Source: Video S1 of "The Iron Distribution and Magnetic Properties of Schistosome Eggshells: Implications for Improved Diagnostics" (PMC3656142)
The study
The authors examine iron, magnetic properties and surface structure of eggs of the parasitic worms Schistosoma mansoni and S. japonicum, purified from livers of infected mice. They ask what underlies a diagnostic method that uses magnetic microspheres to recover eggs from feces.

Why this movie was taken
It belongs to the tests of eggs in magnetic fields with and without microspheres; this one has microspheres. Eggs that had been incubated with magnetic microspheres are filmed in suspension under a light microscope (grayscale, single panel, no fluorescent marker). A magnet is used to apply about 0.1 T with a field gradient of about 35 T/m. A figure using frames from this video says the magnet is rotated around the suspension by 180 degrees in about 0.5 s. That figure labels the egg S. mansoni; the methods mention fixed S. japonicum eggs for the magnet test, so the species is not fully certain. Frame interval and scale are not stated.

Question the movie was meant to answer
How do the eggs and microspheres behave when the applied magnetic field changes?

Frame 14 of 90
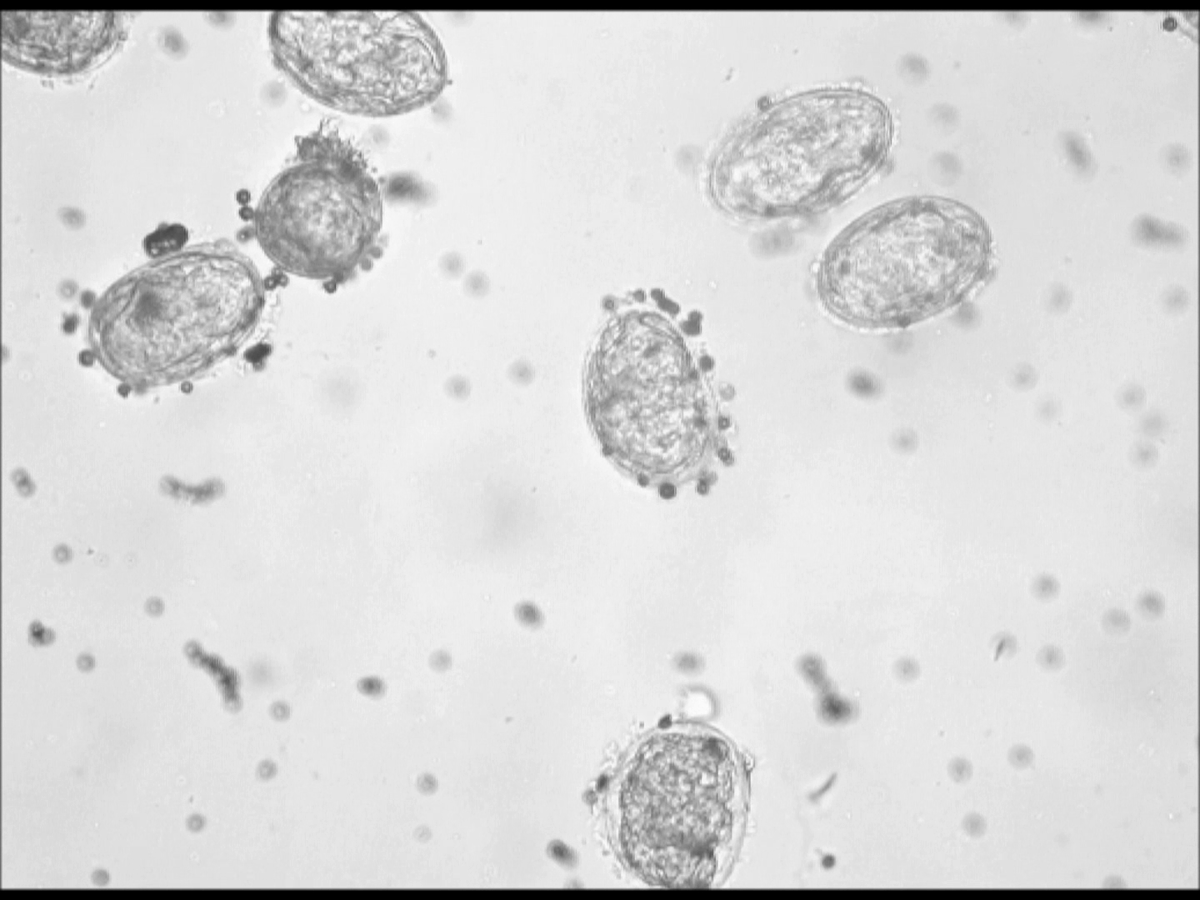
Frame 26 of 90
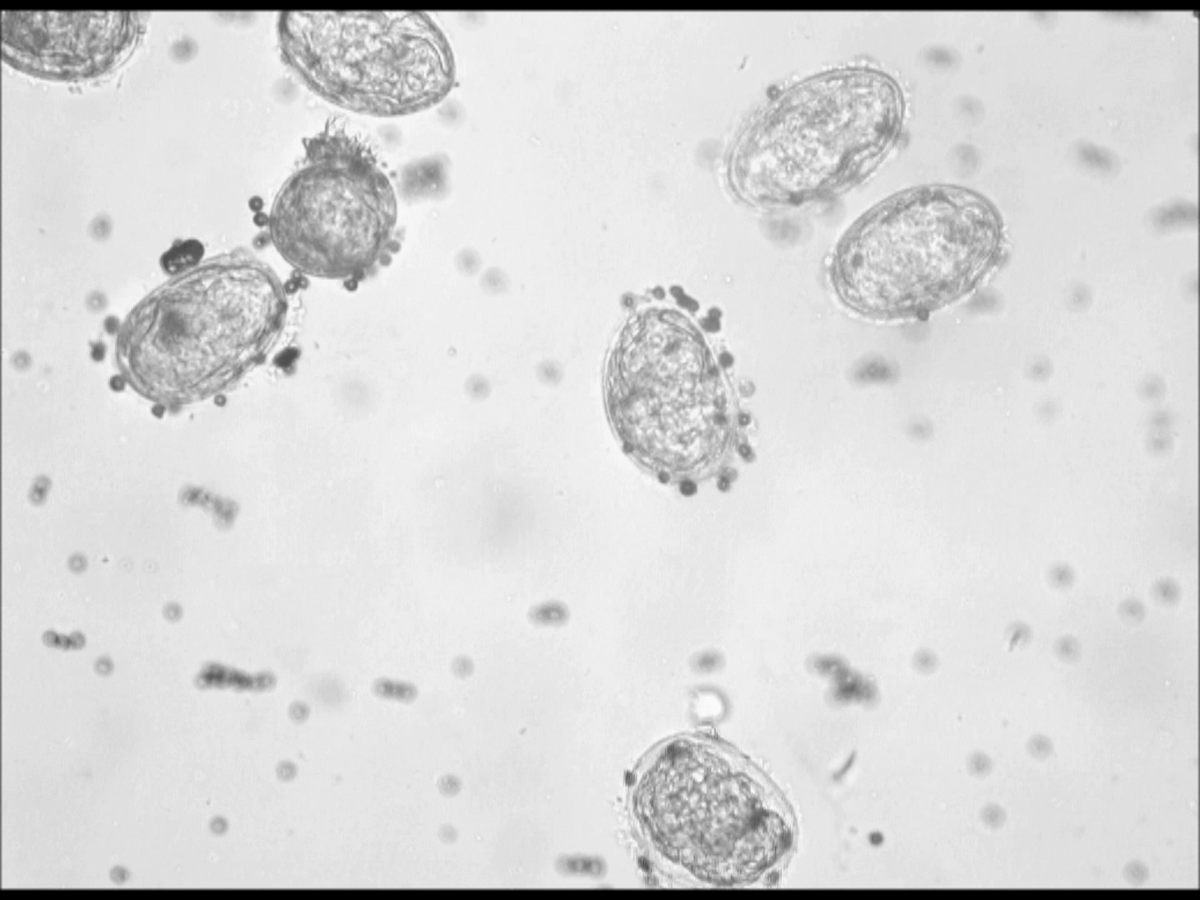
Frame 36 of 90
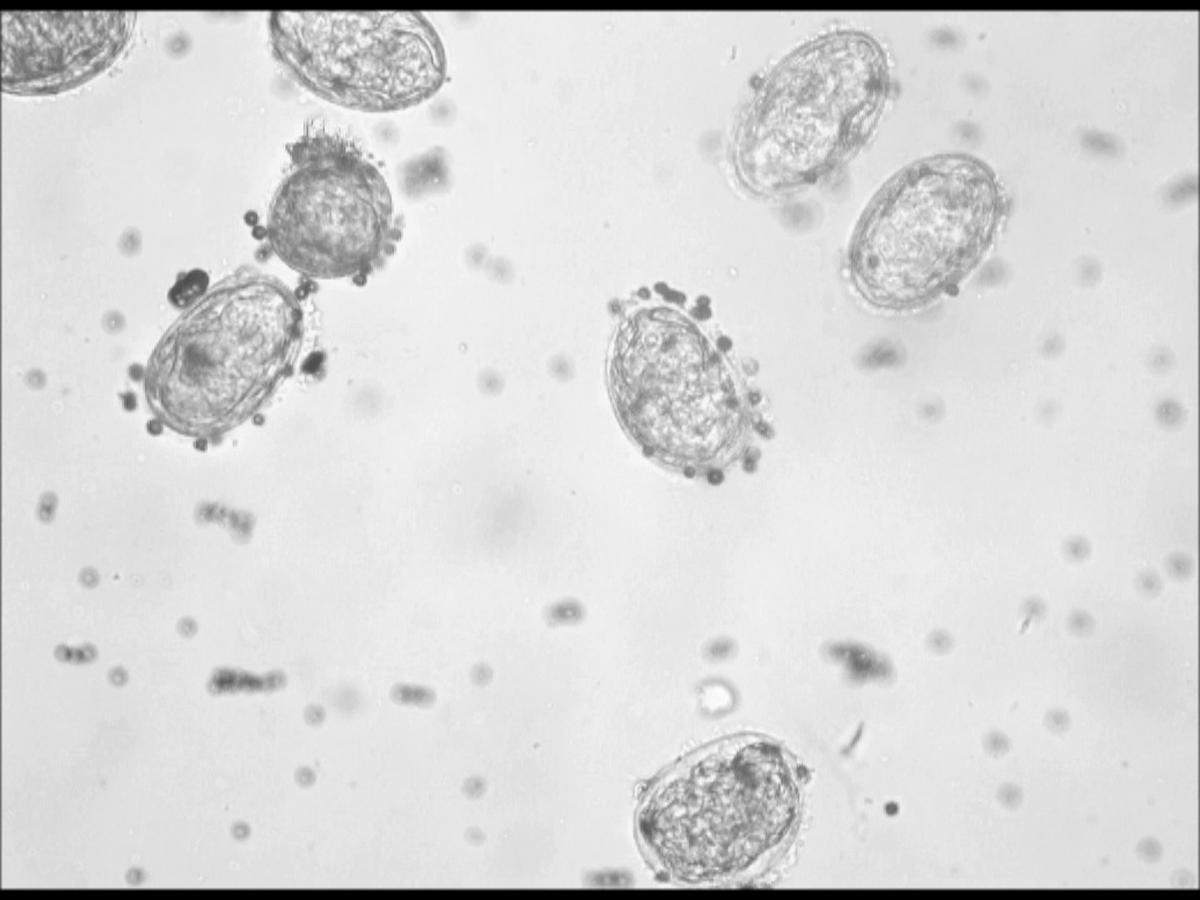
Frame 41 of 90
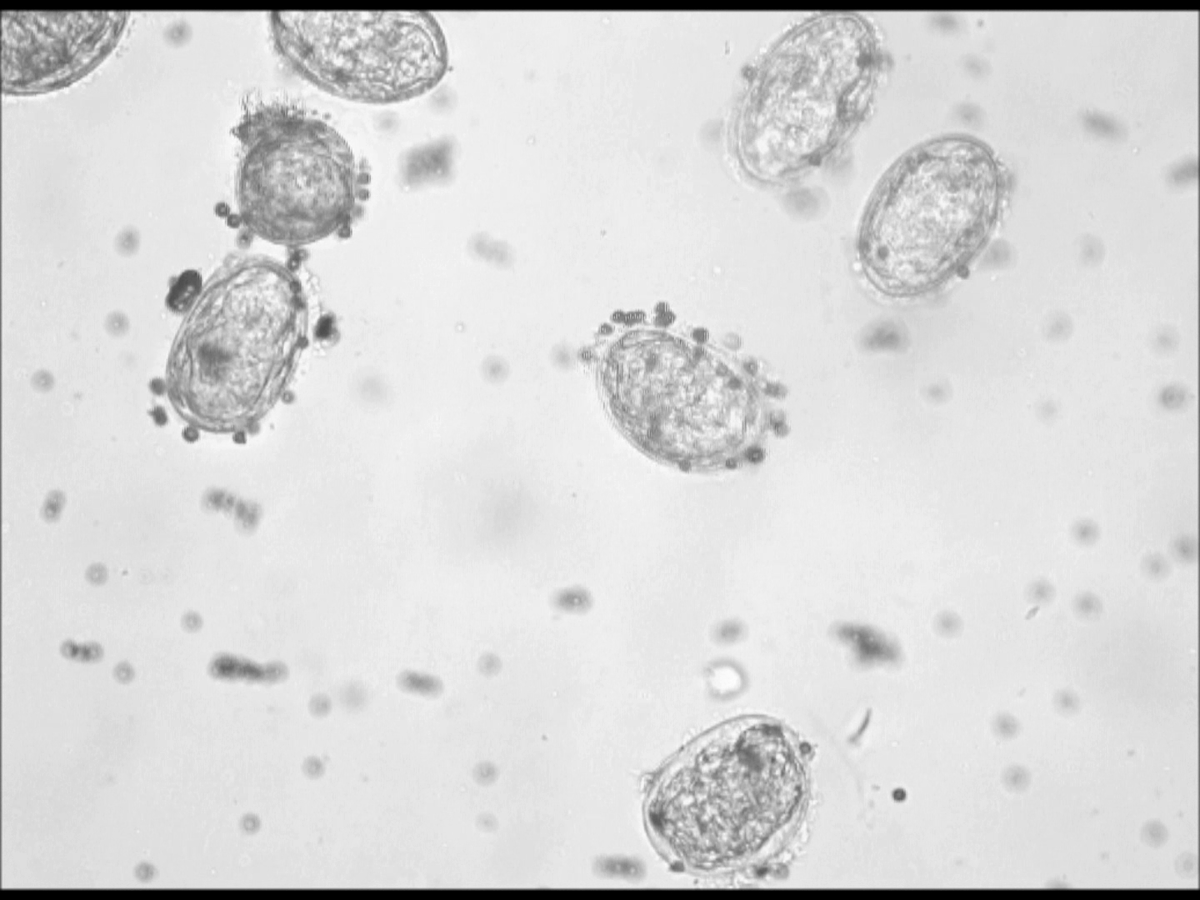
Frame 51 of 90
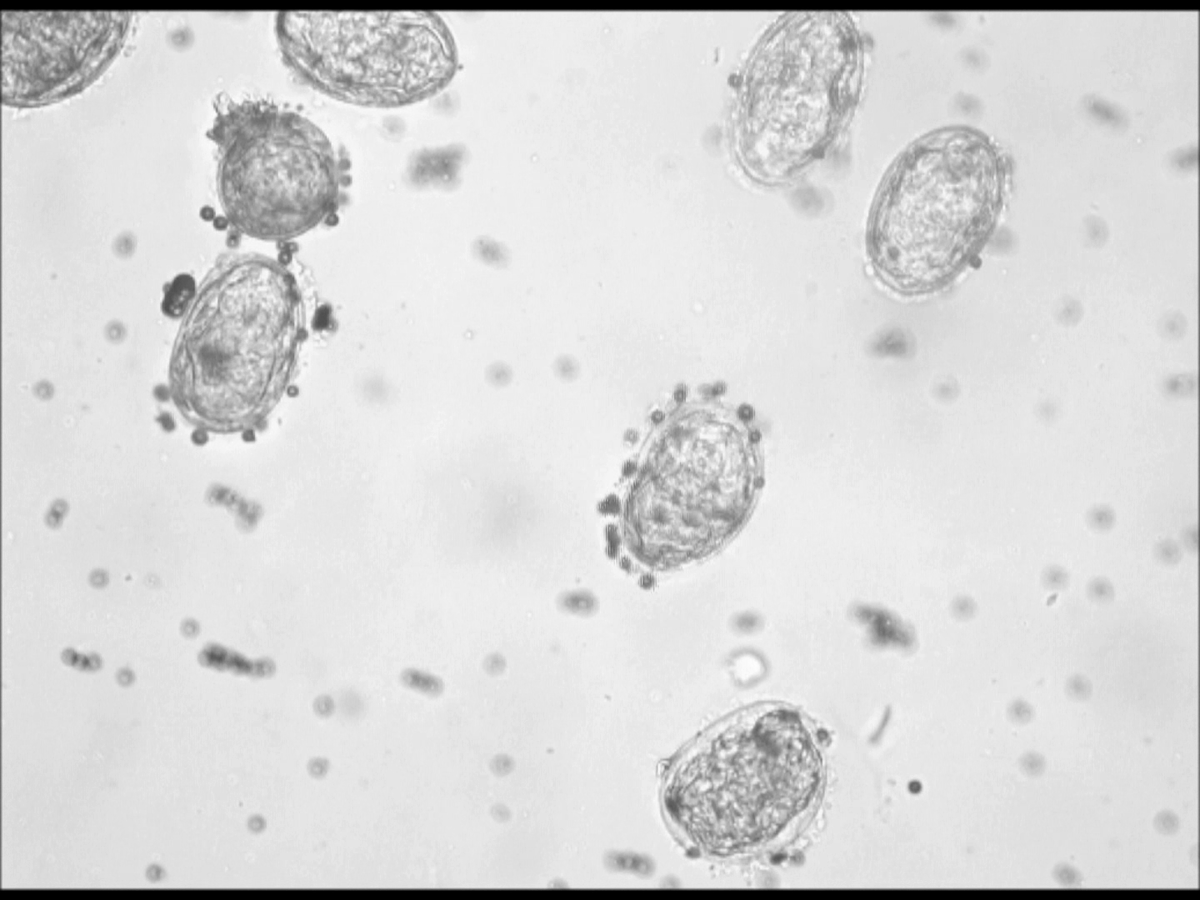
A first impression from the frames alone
One bead pair stays crosswise to the free chains while following the turning field. Seen: after the swing most chains lie nearly along one axis, but this doublet stays steep. By frame 61 it slopes opposite to the neighbouring chain. By frames 76-84 the chains stand nearly upright and the doublet lies nearly flat. It is still roughly crosswise at frame 89. It has therefore turned clockwise with the field at an offset of about 90 degrees. Known: beads with only induced moments should pair end to end along the field. Inference: two beads stuck together may carry fixed moments pointing across their joining line, so the pair is a magnetically live compass read at right angles. The same rule on a shell would make egg orientation depend on each bead's frozen moment as well as on bead positions. The earlier notes mention a steep doublet only once and leave it unexplained.

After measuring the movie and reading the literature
One bead pair follows the magnet sideways
As the magnetic field turned, loose chains of magnetic beads pointed along it, but one stuck pair of beads turned with them while lying almost crosswise, probably because its magnetic axis does not run along the line joining the beads.

Schistosome eggs with attached magnetic beads were filmed while a magnet was moved. Loose beads form short chains, which act as compass needles. The first reader noticed one free pair that seemed to follow the field sideways.

First, the limits. This is one pair in one movie: of 13 free clusters tracked, it alone is crosswise, and the other 12 lie within 30 degrees of the field. Field reversal, bead magnetometry and focusing through depth cannot be tested here, so the cause is inferred.

The pixels support the observation. With three straight chains as the field direction, the chains turned clockwise by 76 degrees from frame 19 to 84 and the pair by 80, slope 1.07, r = 0.997. The pair kept 77 +/- 2 degrees from them and was still crosswise at frames 86 and 89. Against a fixed right angle: the mean is 77, it falls from 79 to 75 and then to about 71 and 63, and before and during the swing the projected separation was only 31-54 degrees. The chains were foreshortened then, and a rough correction gives 66-67 degrees in 3D (inferred).

Simple artefacts fail. A debris rod did not turn, and the single-bead layout rotated about 5 degrees the other way. Lag fails because the offset persisted while the chains were nearly still. Constant length argues against a tilted chain. A pair that formed during the movie lay near the field.

The best account is a body-fixed magnetic axis at a steep angle to the line joining the beads. Frozen moments in both beads are not shown. At about 0.1 T induced attraction should pull two equal beads end to end, and published rigid dimers approach the field as it strengthens. One weakly magnetic bead, or an easy axis without a permanent moment, would look the same. The two beads are equal in size and differ by about 8% in darkness, which does not decide it.

The source paper does not mention the pair, chains or bead remanence in the text read. Figure 5 crops this region out, and Figures 6, S1 and S2 count bound beads. The effect is published for bead dimers in PMC13626079. What is left is one clear example at a higher stated field; any effect on egg orientation is untested.

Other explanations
1. One bead weakly magnetic or non-magnetic, so the pair carries the other bead's random axis. About 35%, within the favoured family. For: mixed dimers hold preferred angles (PMC13626079), and the competing induced torque is removed. For a random axis 34% would lie over 70 deg from the joining line (geometry, inferred). The two beads differ in darkness by about 8% (27.4 against 29.8, paired t -17), but shading is not excluded as the cause. Against: equal size.

2. Frozen moments in both beads with a transverse sum (first reader). About 20%, within the family. For: slope 1, steady offset. Against: needs high remanence or weak susceptibility at 0.1 T; untested.

3. Anisotropic susceptibility, no permanent moment. About 20%, within the family. For: single beads have one anisotropy axis whose stiffness begins to saturate near 100 mT (PMC12895231). Against: must beat the induced pair torque; untested.

4. Hidden third bead or chain along the view axis. About 15%. For: single focal plane, no focus series. Against: constant elongation, two equal-sized rings.

5. Local field direction differs. Under 5%. Against: neighbouring chains follow the global field.

6. Flow, stage or camera rotation. Under 3%. Against: checks.

7. Viscous lag. Under 2%. Against: checks.

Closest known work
Nearest: PMC13626079 (opened in part). Rigid dimers of superparamagnetic beads carry an induced plus an effective permanent moment and sit at a dimer-specific angle to the field; magnetic/non-magnetic dimers hold a preferred angle set by the magnetic bead. Same: rigid two-bead pair off the field axis, fixed cone angle. Differs: 3 um Dynabeads, mT static or reversed field. What is left as new: one pair at about 77 deg in a moved magnet's field stated as about 0.1 T, among egg-capture beads.

PMC12895231 (opened in part): single superparamagnetic beads have one anisotropy axis. Same: a possible source of a body-fixed axis. Differs: no pairs.

PMC2100366 (opened in part): original egg-bead method; the passages read have no bead-pair orientation.

PMC3794771 (not opened; search listing): remanent composite microspheres; shows remanence exists.

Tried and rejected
Viscous lag, flow or camera rotation, local field distortion and end-on chain projection were each tested and rejected or made unlikely. I suspected the pair left the view after frame 84; a wider crop showed it at 86 and 89. A second candidate (x128, y241 at frame 41; elongation 1.17, offset 83, slope 0.93) was not counted: blurred, barely elongated, aligned with the chains before the swing, and in a class where 1 of 25 nearly round tracks also passes. Comparing the two beads gave equal size and an 8% darkness difference that does not decide between rivals. Polarity could not be tested.

